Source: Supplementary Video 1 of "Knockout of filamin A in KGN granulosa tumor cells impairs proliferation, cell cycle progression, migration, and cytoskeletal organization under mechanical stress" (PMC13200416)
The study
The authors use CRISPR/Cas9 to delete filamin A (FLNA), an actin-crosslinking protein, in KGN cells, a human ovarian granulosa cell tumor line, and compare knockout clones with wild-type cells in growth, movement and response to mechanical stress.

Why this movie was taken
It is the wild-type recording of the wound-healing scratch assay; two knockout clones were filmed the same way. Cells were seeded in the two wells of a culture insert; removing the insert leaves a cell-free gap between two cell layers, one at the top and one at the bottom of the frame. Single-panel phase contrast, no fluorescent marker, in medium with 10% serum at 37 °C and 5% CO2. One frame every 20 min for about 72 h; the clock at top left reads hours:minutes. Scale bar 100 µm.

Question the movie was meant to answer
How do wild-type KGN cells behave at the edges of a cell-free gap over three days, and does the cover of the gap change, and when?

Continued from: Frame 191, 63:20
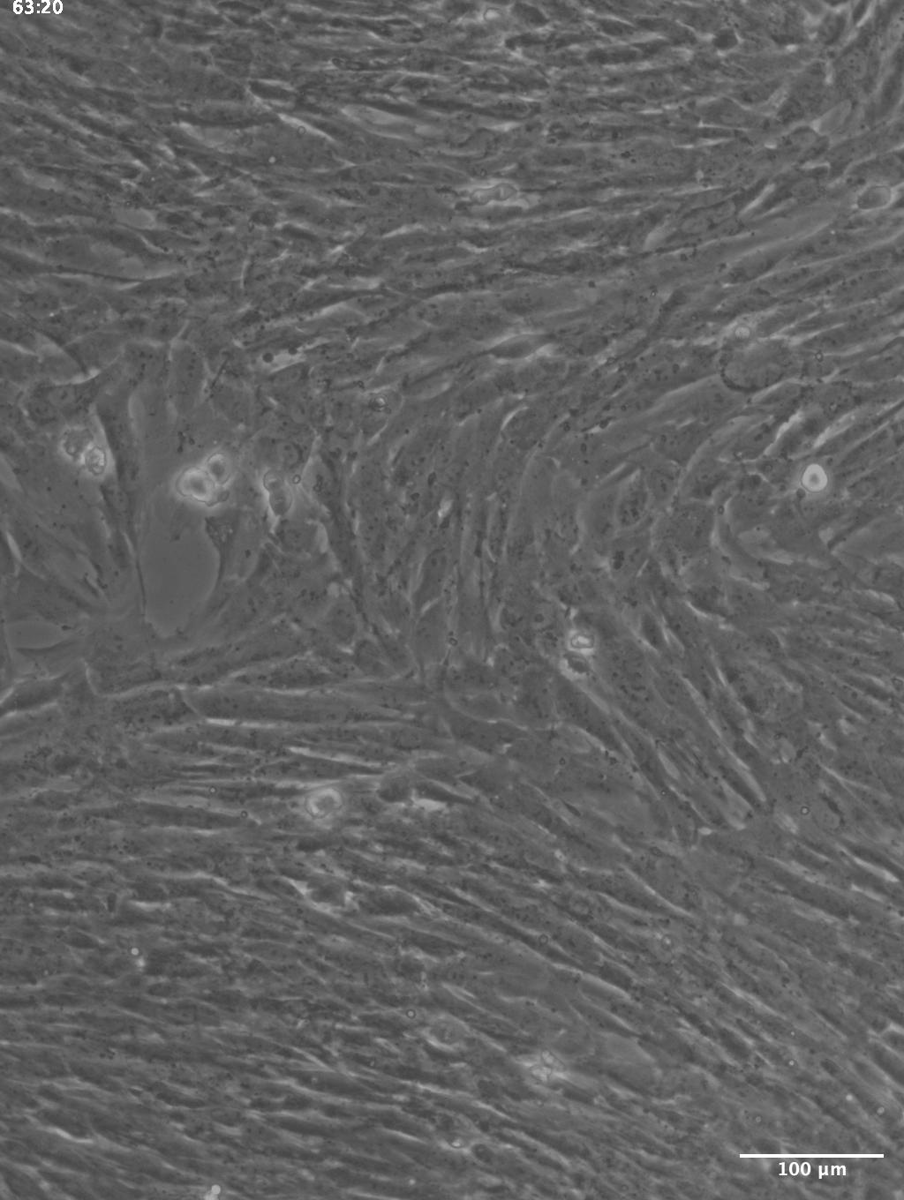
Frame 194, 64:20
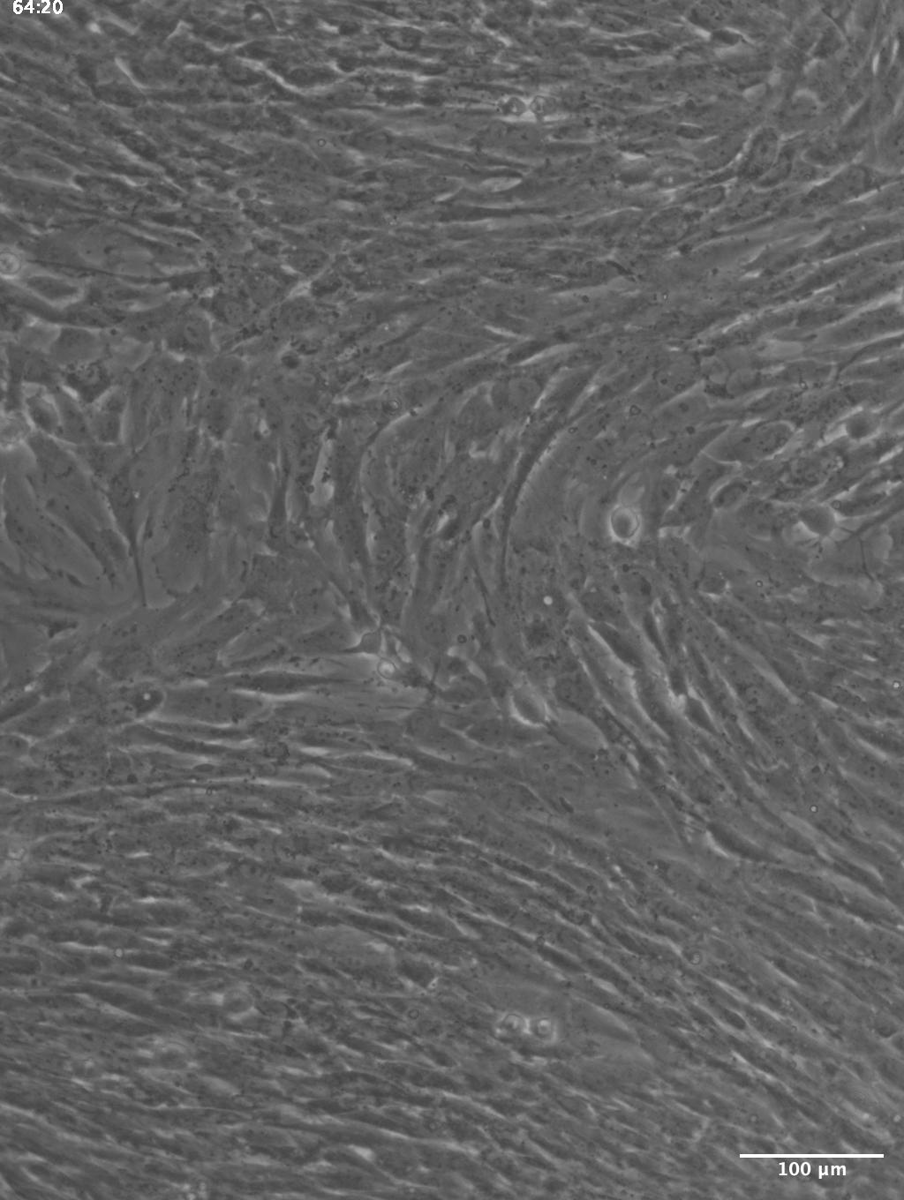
The layer repairs the opening left by the rounded cell within about an hour, so the loss of cover was brief. The lobed cluster has flattened by 63:40, favouring respreading daughters over death. The space beside it is about 50 µm across at 63:40, narrows to an L-shape at 64:00, and by 64:20 leaves only a sliver. A broad, thin cell advances from the division side, probably a daughter or neighbour extending an actin-driven lamella; the irregular filling argues against an evenly contracting rim.

The other lobed cells in the former gap also flatten by 63:40. New divisions follow quickly: in each sheet, a cell that is single and round at 64:00 appears as two bodies at 64:20, while another in the lower sheet is lobed at 64:00 and flat by 64:20. Proliferation therefore persists at high cover.

The bright cell near the V is gone by 63:40, probably detached, though rapid respreading is possible. The round cell in the former gap at 64:20 could be newly mitotic.

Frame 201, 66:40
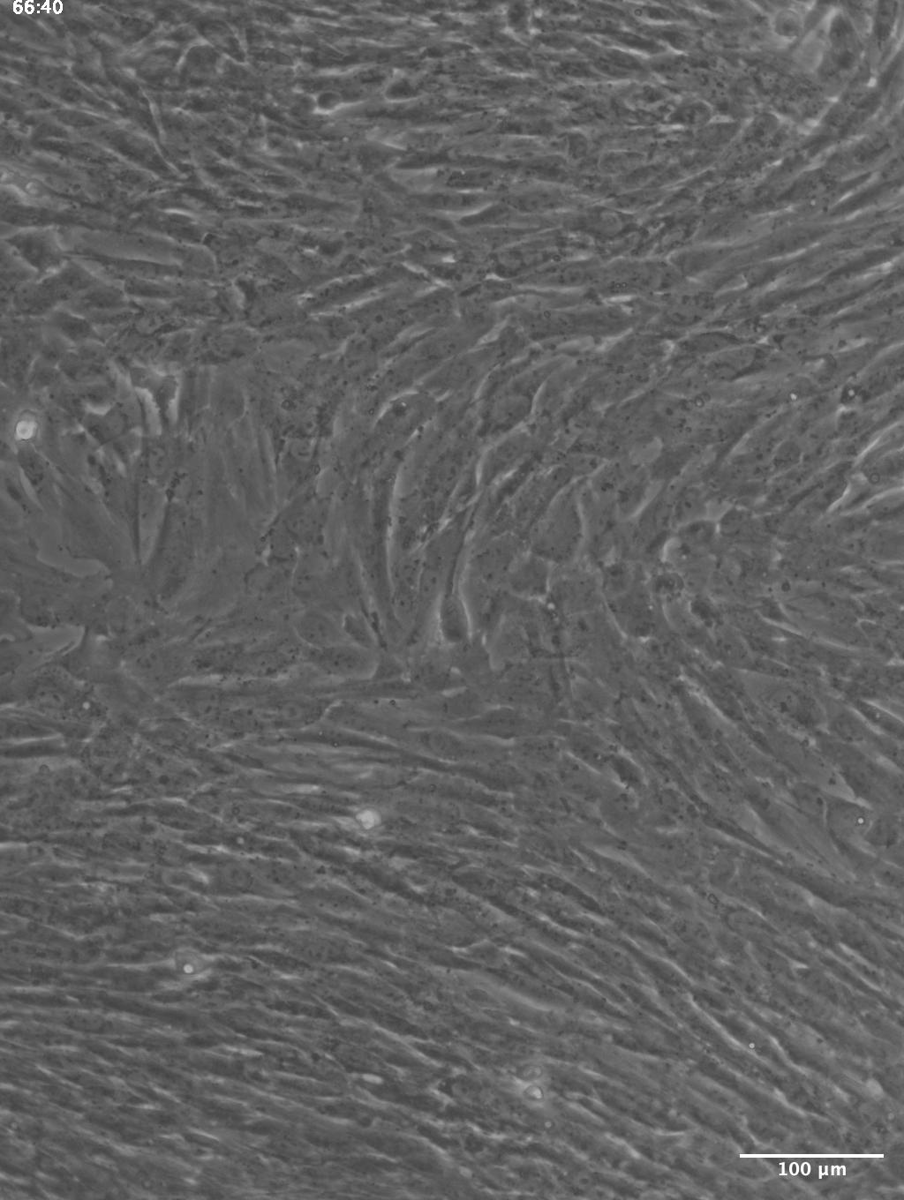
The layer keeps dividing, and cover lapses again close to the last repair. On the first-lobe side of the former gap, two smooth spaces appear at 64:40 on either side of a thin, taut cell process, the larger about 50 by 35 µm. The cell edge above the larger space is ragged, and from 65:40 it spreads down across it, so that by 66:40 little remains. No rounded cell sits at their margins, so spread cells pulling apart in this disordered patch probably open them; a very thin lamella cannot be ruled out. Cover is therefore weakest where cells fan in different directions, and division is not its only cause of loss.

At 64:40 a burst of about four rounded or lobed cells appears where the former gap meets the lower sheet, and nearly all have flattened by 65:00. The two-bodied cells in each sheet and the round cell in the former gap are also flat by 64:40. Another cell there thickens at 66:00, is a blebby cluster at 66:20 and flattens by 66:40, which fits division. These leave no clear space, so neighbours probably overlap enough.

Not every rounded cell recovers. One bright body in the lower sheet becomes more compact from 65:20 to 66:40, and another at the edge of view stays rounded throughout, so both may be dying or loosely attached.

Cells in the former gap still sweep in arcs but end abruptly against the lower sheet, so contact has not erased that boundary.

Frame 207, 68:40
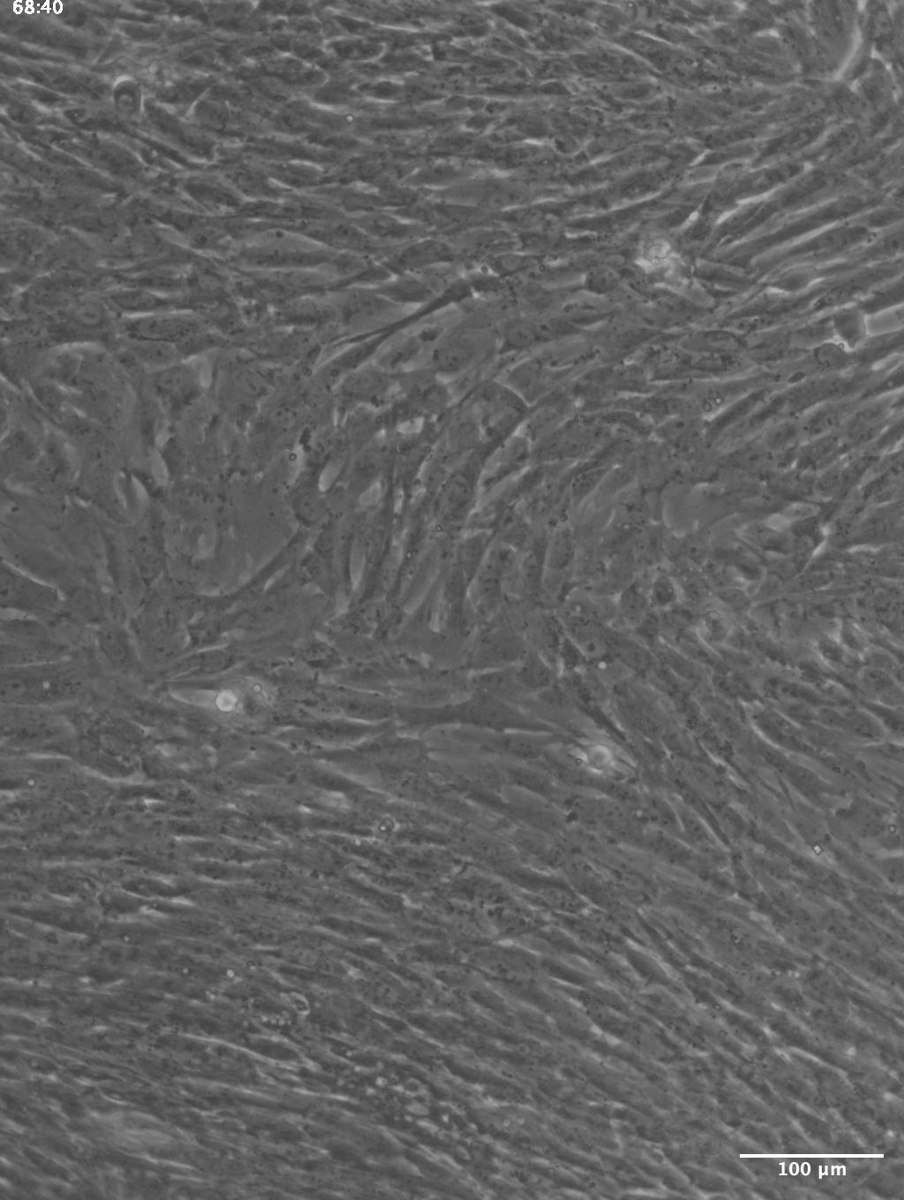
The layer stays essentially closed while its cells keep dividing, mostly in short bursts. By 67:40 about four cells have rounded in the former gap and the adjoining lower sheet. The sphere nearest the upper sheet is flat by 68:00, which fits a mitotic round trip, and the other cells lose height over the same 20 to 40 minutes. New rounding follows. A thick cell in the upper sheet at 68:20 becomes a blebby cluster by 68:40, probably dividing, although death is possible.

Two bright bodies in the lower sheet shrink by 67:20 and are gone by 67:40, supporting dying or loosely attached cells.

A smooth patch about 40-50 µm across appears in the former gap from 67:40. It could be a thin, spread cell or a small opening, so cover there is uncertain. The former gap's long cells keep shifting their arcs but still end abruptly at the lower sheet, so crawling and turning have not erased that boundary.

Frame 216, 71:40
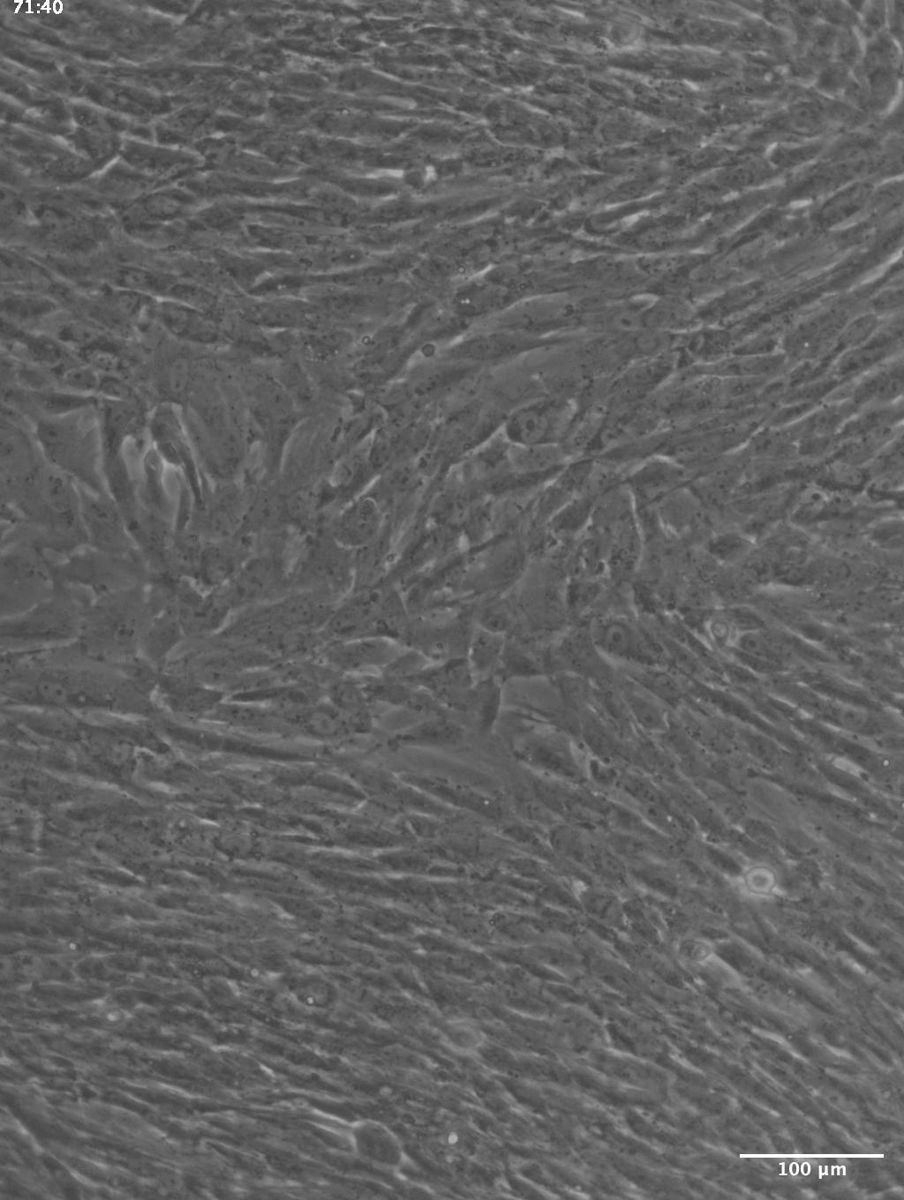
The layer has no large gap, and the cells of the former gap keep rotating toward the old border. Midway along, their average direction falls from about 60° to the border at 69:00 to about 40° at 71:40, so the steep arcs become oblique and the abrupt join with the lower sheet softens there. They still do not match the upper sheet, whose cells lie within about 15° of the border. Contact alignment with ongoing crawling probably drives this, although a disordered patch on the first-lobe side remains.

Division continues throughout. The blebby upper-sheet cluster is flat by 69:20, favouring division over death. A lower-sheet cell round at 69:20 becomes two low bodies at 69:40 and is flat by 70:00. One beside it stays raised until at least 70:20, so slow mitosis or loose attachment remain possible.

Cover still flickers locally. Beside the thin, spread cell in the former gap, a smooth oval about 40 by 65 µm appears at 69:20-69:40, a ragged lamella front crosses it by 70:00, and it is textured by 71:40. This fits a small opening being refilled, although one thin lamella sliding over another is possible. Meanwhile bright slits and a new smooth patch about 40 µm across appear elsewhere as cells narrow, perhaps small openings.

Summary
Wild-type KGN cells close the gap as loosely attached crawlers that repeatedly form and break cell-cell contacts, probably using actin-driven lamellae, substrate adhesion and intercellular tension. Border cells first flatten and re-anchor (by 01:00). From about 02:00 the lower border sends out isolated cells and lobes, while the upper border stays nearly straight for many hours. One lower stream lengthens behind a single leader, loses it by 15:00, appears to regain it by 17:40 and widens into a wedge by 22:40. Cells from both borders first link at about 29:20 and form a bridge by 31:40, which branches and fills the gap sideways. Leaders cross the second-lobe side by 41:40, leaving small holes. Long upper-border cells drive much of the slower first-lobe closure, reaching the opposite margin by 49:00. No clear gap remains at 57:40. Cells round, split and respread throughout, so division probably adds cells to the crawling front. Afterwards small local openings recur and refill (58:20-59:20, about 60:20, 62:20-64:20 and 64:40-66:20), and cells in the former gap partly realign by 71:40.

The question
The movie clearly answers how cover changes: a cell-free gap of about 530 µm at 00:00 is about 70% open at 22:40, bridged and about 45% open at 31:40, reduced to pockets (about 7%) at 47:40 and essentially closed by 57:40. Edge cells spread, then crawl singly and in streams, detach, rejoin and bridge, with unequal timing at the two borders. The mechanism is only partly answered. Migration is directly visible, and division is strongly supported by rounding, pairing and respreading, but their shares were not measured. Thin lamellae make the exact closing time uncertain. In one knockout-clone recording of the same assay, about 12% of the initial open area remains at 71:40, so slower closure there is possible; with one field each, this does not establish filamin A's role.

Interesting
1. The upper border lags for about a day, then leads late closure. Its cells' initial alignment along the insert wall may delay turning into the gap, though density or handling could differ. The lag is clear; the cause is a guess. Random versus aligned borders at matched density would test it.

2. A single bridge precedes lateral filling, and its flank alternates between smooth arcs and ragged lamellae. This could reflect competition between contractile tension and spreading. I am confident of the shapes, moderately so of the mechanism. Laser cutting, traction-force measurements or mild myosin inhibition would test it.

3. Cover returns before alignment: arcs and an abrupt boundary with the lower sheet persist for hours after 57:40, and small openings recur within the misaligned former gap. Two follow rounding cells; others appear where spread cells pull apart. Closed tissue may therefore retain mechanically weak, poorly ordered sites. The misalignment is clear and the openings likely, though thin lamellae could line some; weakness is speculative. Nuclear tracking, orientation maps, membrane labels and stretching would test it.

